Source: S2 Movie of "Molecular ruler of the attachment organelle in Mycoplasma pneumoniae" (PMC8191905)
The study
M. pneumoniae is a small wall-less bacterium that glides on surfaces and has a polar extension called the attachment organelle. The authors change the size of HMW2, a coiled-coil protein of this organelle, and examine the organelle and the cells' behaviour.

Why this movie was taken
To show single cells of three strains side by side on serum-coated glass at room temperature. Three stacked panels: top, dec_5 (5th predicted coiled-coil domain of HMW2 deleted); middle, standard (full-length HMW2); bottom, inc_5 (5th domain doubled). All are an hmw2-deficient mutant (NA7) complemented with HMW2 tagged with mCherry and EYFP; no fluorescence is shown here. Images are greyscale, with cells dark on a lighter background, apparently phase contrast (the method given for gliding, not stated in the caption). The whole field is 6.0 × 4.5 µm. The printed clock runs from 0.0 to 17.0 with no unit, most likely seconds; 171 frames, so about 0.1 s apart.

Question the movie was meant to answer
How does each cell move over the glass, and does movement differ between strains with different HMW2 sizes?

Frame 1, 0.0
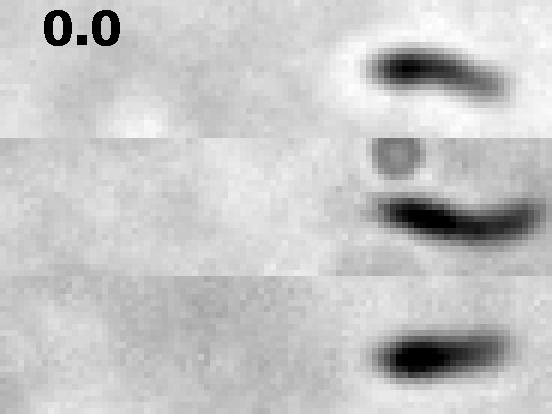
Each cell here is a *Mycoplasma pneumoniae* bacterium, which has no wall and no flagella and, from other work, glides with its attachment organelle in front. On the organelle surface, P1 adhesin complexes bind sialylated sugars, which serum glycoproteins supply on this glass. Inside, a protein core of paired plates, with a terminal button at the tip and a bowl at the base, supports the organelle and is thought to pass force or movement to the adhesins, though how is unsettled. Coiled-coil HMW2 is a main plate component, and cells lacking it fail to build a working organelle. Restoring it in shortened, full-length or lengthened form therefore asks how far the core's dimensions can change before gliding suffers.

At time zero all three cells lie flat and elongated, so each strain can apparently keep a polarised shape on the glass. The dec_5 and inc_5 cells span about 1.5 µm and the standard cell nearly 1.9 µm, but single cells vary too much to credit HMW2. Each has a denser end and a paler or thinner opposite end, probably a trailing tail. The denser end faces open glass and is my guess for the front; the organelle itself is not resolved, and one frame cannot show gliding.

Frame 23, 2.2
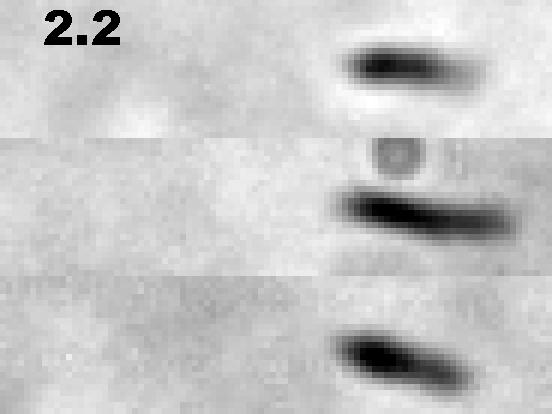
All three cells are now gliding with the denser end leading, which supports my guess about the front. Between 0.0 and 2.2 the standard and inc_5 fronts advance about 0.4 µm and the dec_5 front nearer 0.25 µm, having barely moved at first. If the clock is in seconds, that is roughly 0.1–0.2 µm/s. The background texture and the round particle beside the standard cell stay put, arguing against stage drift. Both altered HMW2 sizes therefore still support propulsion; one cell each over so short a run cannot rank the strains.

The rear of the standard cell swings from one side to the other and blurs around 1.1 while its front keeps a steady course, then lies nearly straight behind. The inc_5 rear also swings across. The cells are probably held and pulled at the front, by P1 complexes repeatedly binding and releasing sialylated sugars, while the loosely attached, wall-less rear is jostled by thermal motion and towed.

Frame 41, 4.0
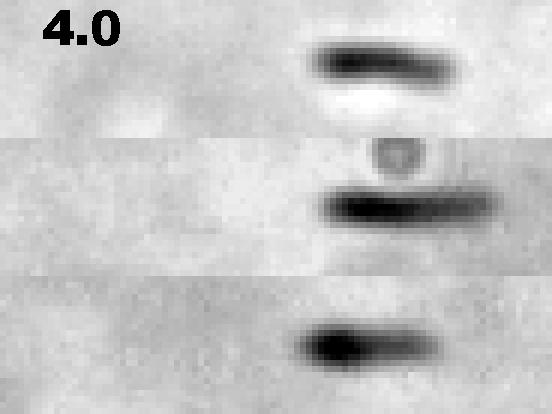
All three cells keep gliding with the denser end forward, but their relative pace has shifted since the last interval, which strengthens the case against ranking strains from single runs. The inc_5 front still gains most, about 0.4 µm, and the dec_5 front about 0.35 µm, while the standard front, well ahead of dec_5 before, now covers only about 0.2 µm. The inc_5 cell makes more than half its gain after 3.4. Such uneven progress would fit a changing number of P1 complexes gripping or dragging at once, or patchy sialylated glycoprotein on the glass; neither can be seen here.

The rears still swing more than the fronts. The dec_5 rear flicks aside at 2.5 and is back by 2.8, and the standard rear swings out, then into line by 4.0. The inc_5 rear crosses over around 3.1 as its dense front becomes rounder and its tail paler, perhaps because the tail tilts off the glass. This fits a flexible, weakly held rear towed by an anchored front.

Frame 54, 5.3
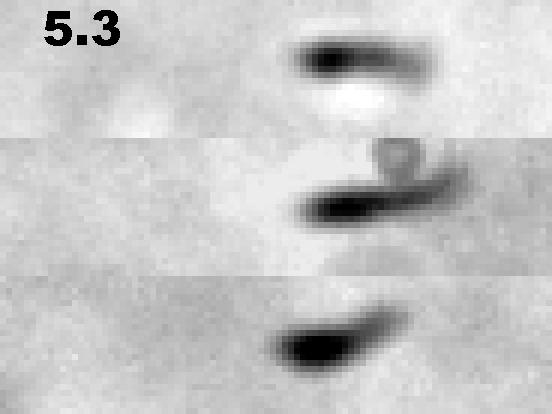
All three cells glide with the dense end first, at similar overall rates: the dec_5 and standard fronts advance about 0.2 µm and the inc_5 front about 0.25 µm. The dec_5 cell hardly moves until about 4.6, then makes most of its advance. The inc_5 cell does the opposite, gaining nearly all its ground by 5.0 and then coming almost to rest. Pausing is therefore not tied here to one HMW2 size; P1 complexes that grip without pulling, or a stickier patch of sugars, could stop either cell.

The standard rear smears into a fan at 4.2–4.4 and again around 5.1, then bends beside the stationary particle, while the front keeps its course. That smearing fits a loose rear moving within single exposures. The inc_5 rear behaves differently: it swings aside by 4.6 while the cell advances, and its angle is greatest at 5.2–5.3, after the front has stopped. Thermal jostling alone would probably keep changing the angle, so the rear may be lightly stuck, or the body may hold a bend; contacts with the glass are not visible. Either way, the bent rear does not visibly steer the front.

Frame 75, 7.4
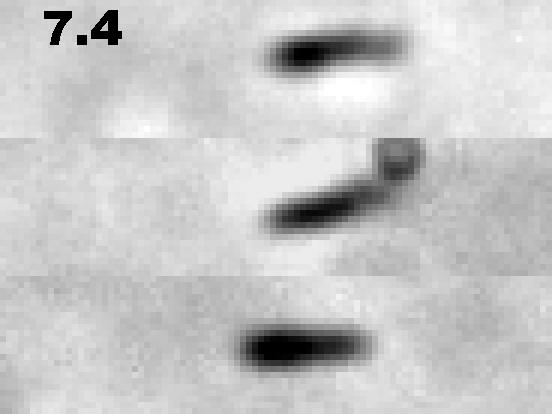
All three cells end this interval well ahead, dense end in front: the standard and inc_5 fronts gain about 0.4 µm and the dec_5 front about 0.3 µm. Only the standard cell moves evenly. The inc_5 front stays at rest until 5.8 and the dec_5 front hardly moves until about 6.2, so a lengthened and a shortened HMW2 both allow a pause and a recovery.

The inc_5 rear gives up much of its angle by 5.5, while its front is still at rest, then comes slowly into line by 7.4 as the cell advances. This argues against a lasting bend in the body. The first step cannot be towing, so a light hold probably gave way, or the tail swung thermally; the later alignment fits a tail drawn along by the front. The dec_5 rear instead flips from one side to the other between 6.4 and 7.4, as expected of a nearly free tail.

The standard cell's front veers slightly away from the particle, while its tail overlaps the particle by 6.6, fades at 6.8–7.0 and overlaps it again at 7.4. The particle darkens where the tail crosses it but does not move, as expected of two overlying objects; brushing contact cannot be excluded, but it does not stop propulsion.

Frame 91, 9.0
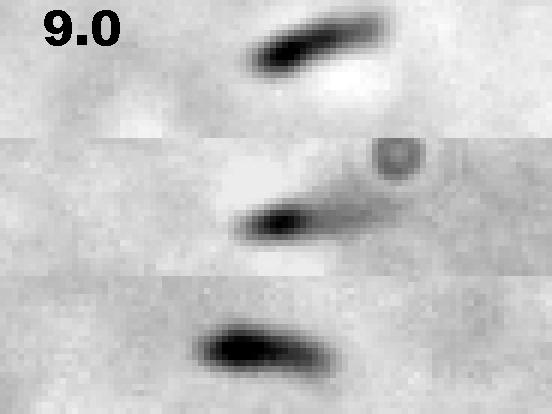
All three cells keep gliding dense end first, but their paces separate: the inc_5 front gains about 0.4 µm, the standard about 0.25 µm and the dec_5 about 0.2 µm. The first two advance fairly steadily. The dec_5 front barely moves until about 8.5, while its rear swings aside by 7.7 and stays angled, so the front probably remains gripped while propulsion stalls. Such stalls now recur in this dec_5 cell; a shorter HMW2 might make force transfer less reliable, but the inc_5 cell has stalled too, and a sticky patch of glass or ordinary variation would look the same.

The standard rear smears at 8.0–8.5, sharpens across the particle at 8.7, then fans out clear of it by 9.0. The particle stays put and its near edge pales again, so the darkening was probably overlap, not lasting attachment. The sharp, dark part of this cell is now only about half as long as at 4.0, as if more of the body has become free to swing, although the front glides on. The inc_5 rear trails in line until 8.7, then swings aside as the front continues, again fitting a loosely held, flexible rear.

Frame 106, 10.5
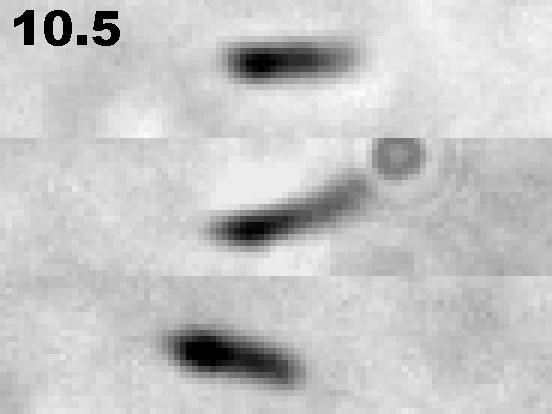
All three cells glide at nearly the same pace, each front gaining about 0.3 µm, so the differences seen in the last interval do not persist. The dec_5 cell leaves its stall and advances fairly steadily, showing that its shortened HMW2 still supports sustained propulsion. The stall was therefore reversible; P1 complexes may have been held briefly by sticky sugars or have pulled less effectively together, but binding is not visible.

The dec_5 rear moves forward at the front's pace without visible stretching, though it keeps much of its angle until about 10.0 and swings into line only by 10.5. The front meanwhile drifts slightly away from the side on which the rear lies, roughly along the tilted body. That fits a lightly held, towed tail rather than a fixed bend.

The standard rear sharpens at 9.5 and 9.8, smears at 9.7 and at 10.0–10.2, then sharpens clear of the particle at 10.5, so the tail again alternates quickly between fast swinging and brief rest. The inc_5 rear nearly lines up by 9.4, then angles again while its front holds its course, so the swing belongs to the rear and does not steer the cell.

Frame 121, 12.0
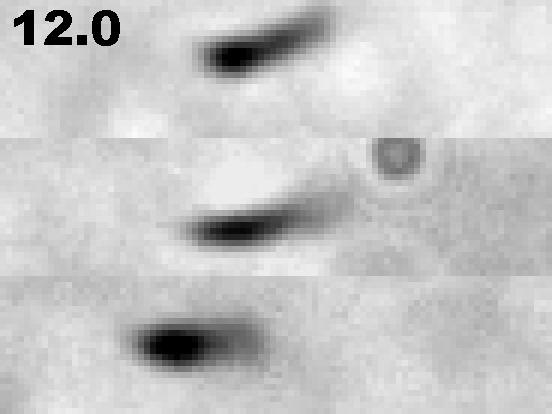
All three cells keep gliding dense end first: the inc_5 front gains about 0.35 µm and the other two about 0.25 µm each. The fronts slow only briefly, the inc_5 one at 11.3–11.7, so shortened, full-length and lengthened HMW2 all support continued propulsion here, with modest differences between these cells.

The dec_5 rear swings aside by 11.0, eases back at 11.2–11.7 and is fully angled again by 12.0, always on the same side, while its front gains ground. A similar angle accompanied the stall before 8.5, so the tail's angle by itself probably does not hold the cell back.

The standard rear smears through much of 10.8–11.5, sharpens at 11.8 clear of the particle, then smears again, so its brief rests do not depend on touching the particle. The inc_5 rear swings toward the cell's line from 11.4 and looks pale and broad at 11.7 and again at 12.0. That broadening suggests fast swinging like the standard tail's, perhaps as a light hold on the glass is released, though tilting off the glass could contribute, as I suggested for 3.1.

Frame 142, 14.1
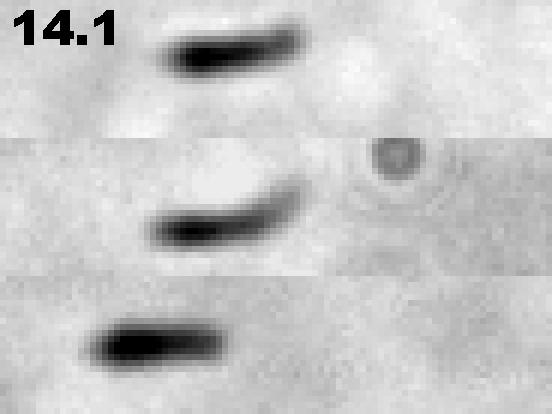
All three cells glide steadily with the dense end first. The dec_5 and standard fronts each gain about 0.4 µm and the inc_5 front nearly 0.5 µm, roughly 0.2 µm/s if the clock is in seconds. The dec_5 front again shows no stall, so its earlier pauses look intermittent rather than a constant limit set by shortened HMW2.

The standard tail, now clear of the particle, curves to one side at 12.7, to the other at 13.4, and back by 14.1, smearing in between. Such reversals beneath a steady front point to a flexible, wall-less rear moved mainly by thermal jostling, and contact with the particle is not needed.

The inc_5 tail is sharp and dark again by 12.4, so its paleness at 12.0 was a brief swing or tilt, not a lasting change in the cell. It then comes gradually into line, while the dec_5 tail, still angled at 12.7, follows more slowly. Both fit light drag on the glass, with the advancing front pulling the rear straight.

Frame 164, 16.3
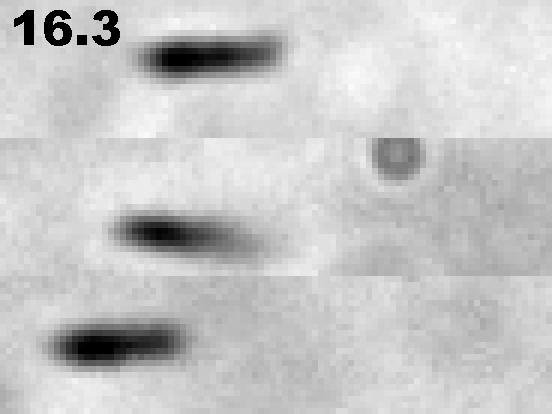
All three cells keep gliding dense end first, the inc_5 front gaining about 0.45 µm, the standard about 0.4 µm and the dec_5 about 0.25 µm, but each slows in turn. The inc_5 and dec_5 fronts gain little between 14.4 and 15.1 and then speed up, while the standard front nearly stops from 15.3 to 15.9. Even the cell with full-length HMW2 therefore pauses, and these single runs cannot rank the HMW2 sizes.

The standard tail straightens until 15.2, then swings to the other side by 15.6 and stays pale and broad. The sharp, dark part of the body shortens at the same time, to about the short length it had at 8.0–11.5, so the freely swinging portion seems to reach closer to the front again. Probably some mid-body contact with the glass has let go, although tilting off the glass would look similar. The front stalls during this change and does not glide faster afterwards, giving no sign that rear drag was limiting it. Its renewed advance fits propulsion concentrated at the leading end.

The inc_5 tail makes only small side-to-side swings, and the dec_5 tail, still bent at 15.9, is nearly in line by 16.3 as its front pulls ahead.

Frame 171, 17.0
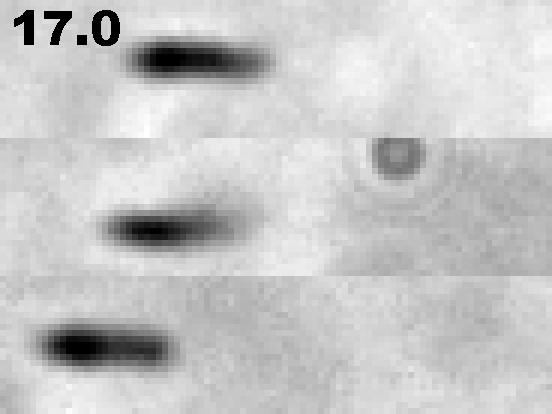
All three cells keep gliding dense end first, each front gaining a little over 0.1 µm at nearly the same pace, so no HMW2 size stops propulsion by the end. Over the whole 17 clock units the fronts advance about 2.6 µm for dec_5, 2.9 µm for standard and 3.7 µm for inc_5, or roughly 0.15–0.22 µm/s if these are seconds. Stalls cost the dec_5 cell ground, but the inc_5 cell also stalled and still went furthest, so one cell per strain cannot tie either behaviour to HMW2.

The standard tail lies to one side until 16.6, then sweeps across and fans out on the other by 17.0, with the sharp body still short. This supports a rear that is free to swing close to the front, though tilting off the glass could add to its paleness. The dec_5 tail flicks aside at 16.5, then crosses by 17.0; the inc_5 tail shifts only slightly. Tail freedom therefore differs among cells that advance equally, which again fits propulsion from the leading end.

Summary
*Mycoplasma pneumoniae* glides with its attachment organelle in front. From other work, P1 adhesin complexes grip sialylated sugars, and an internal core containing HMW2 supports the organelle. One model has force arising at the bowl and passing through the plates to the adhesins [PMC4923136], but this is unsettled, and neither P1 nor the core is visible here.

From 0.0 to 17.0, all three cells advance with the denser end leading and never visibly reverse, while the particle beside the standard cell stays put. Progress is uneven in every strain: the dec_5 cell nearly stops at 4.0–4.6 and again until about 8.5, the inc_5 cell at 5.0–5.8 and the standard cell at 15.3–15.9.

The wall-less rears swing more than the fronts. The standard tail smears at 4.2–4.4 and 9.0, reverses its curve between 12.7 and 14.1, and fans out at 17.0. The inc_5 tail is angled at 5.3, partly straightens while its front is still at rest, then comes into line by 7.4 as the cell advances. This fits a gripping, propelling front towing a flexible, lightly held rear, although tilting off the glass could also explain the paler tails.

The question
The movie answers partly. Each cell glides forward, dense end first, so shortened, full-length and lengthened HMW2 all support propulsion. Comparing 0.0 with 17.0, the fronts gain about 2.6 µm (dec_5), 2.9 µm (standard) and 3.7 µm (inc_5). That is roughly 0.15, 0.17 and 0.22 µm/s if the clock is in seconds. The inc_5 cell is ahead at 5.3, 9.0, 14.1 and 17.0, whereas dec_5 and standard are about level at 5.3. Whether HMW2 size causes these differences is not answered: there is one cell per strain, and pace varies within each. In the paper's field movie of the standard strain, 25 gliding cells that I could follow averaged about 0.10–0.26 µm/s on the same kind of clock, so all three speeds here fall within the spread of cells with full-length HMW2.

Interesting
First, the standard front keeps advancing while its rear swings freely (9.0, 17.0). Propulsion probably needs little rear contact; I am fairly confident that the rear is loose, less so about why. Interference reflection or TIRF imaging with a membrane dye could map contact with the glass during gliding.

Second, all three cells pause and recover, the dec_5 cell most often. Too many P1 bonds, poorly coordinated adhesins or patchy sugars could each do this; my confidence in any HMW2 link is low, because gliding cells in the standard field movie slow almost to rest too. In other work, free sialyllactose both releases and slows gliding cells, pointing to drag from the surface [PMC8498583]. Pause frequencies from many cells per strain, at several sialylated-sugar densities or with free sialyllactose, would separate these.

Third, all three fronts hold fairly straight courses; the standard one veers only about 10° between 5.3 and 12.0, away from the side its tail lies on. This is not the rule for the species: in the standard field movie most gliding cells turn by more than 60° in about 20 clock units, and some come nearly full circle, so the straight runs here may reflect the cells chosen. In *M. genitalium*, deleting the counterpart of the core protein P65 changes the gliding direction, perhaps by altering the organelle's angle to the cell axis [PMC4923136], so organelle alignment may set heading here too; this is a guess. Longer tracks, matched to electron tomography of organelle shape in each strain, would test it.

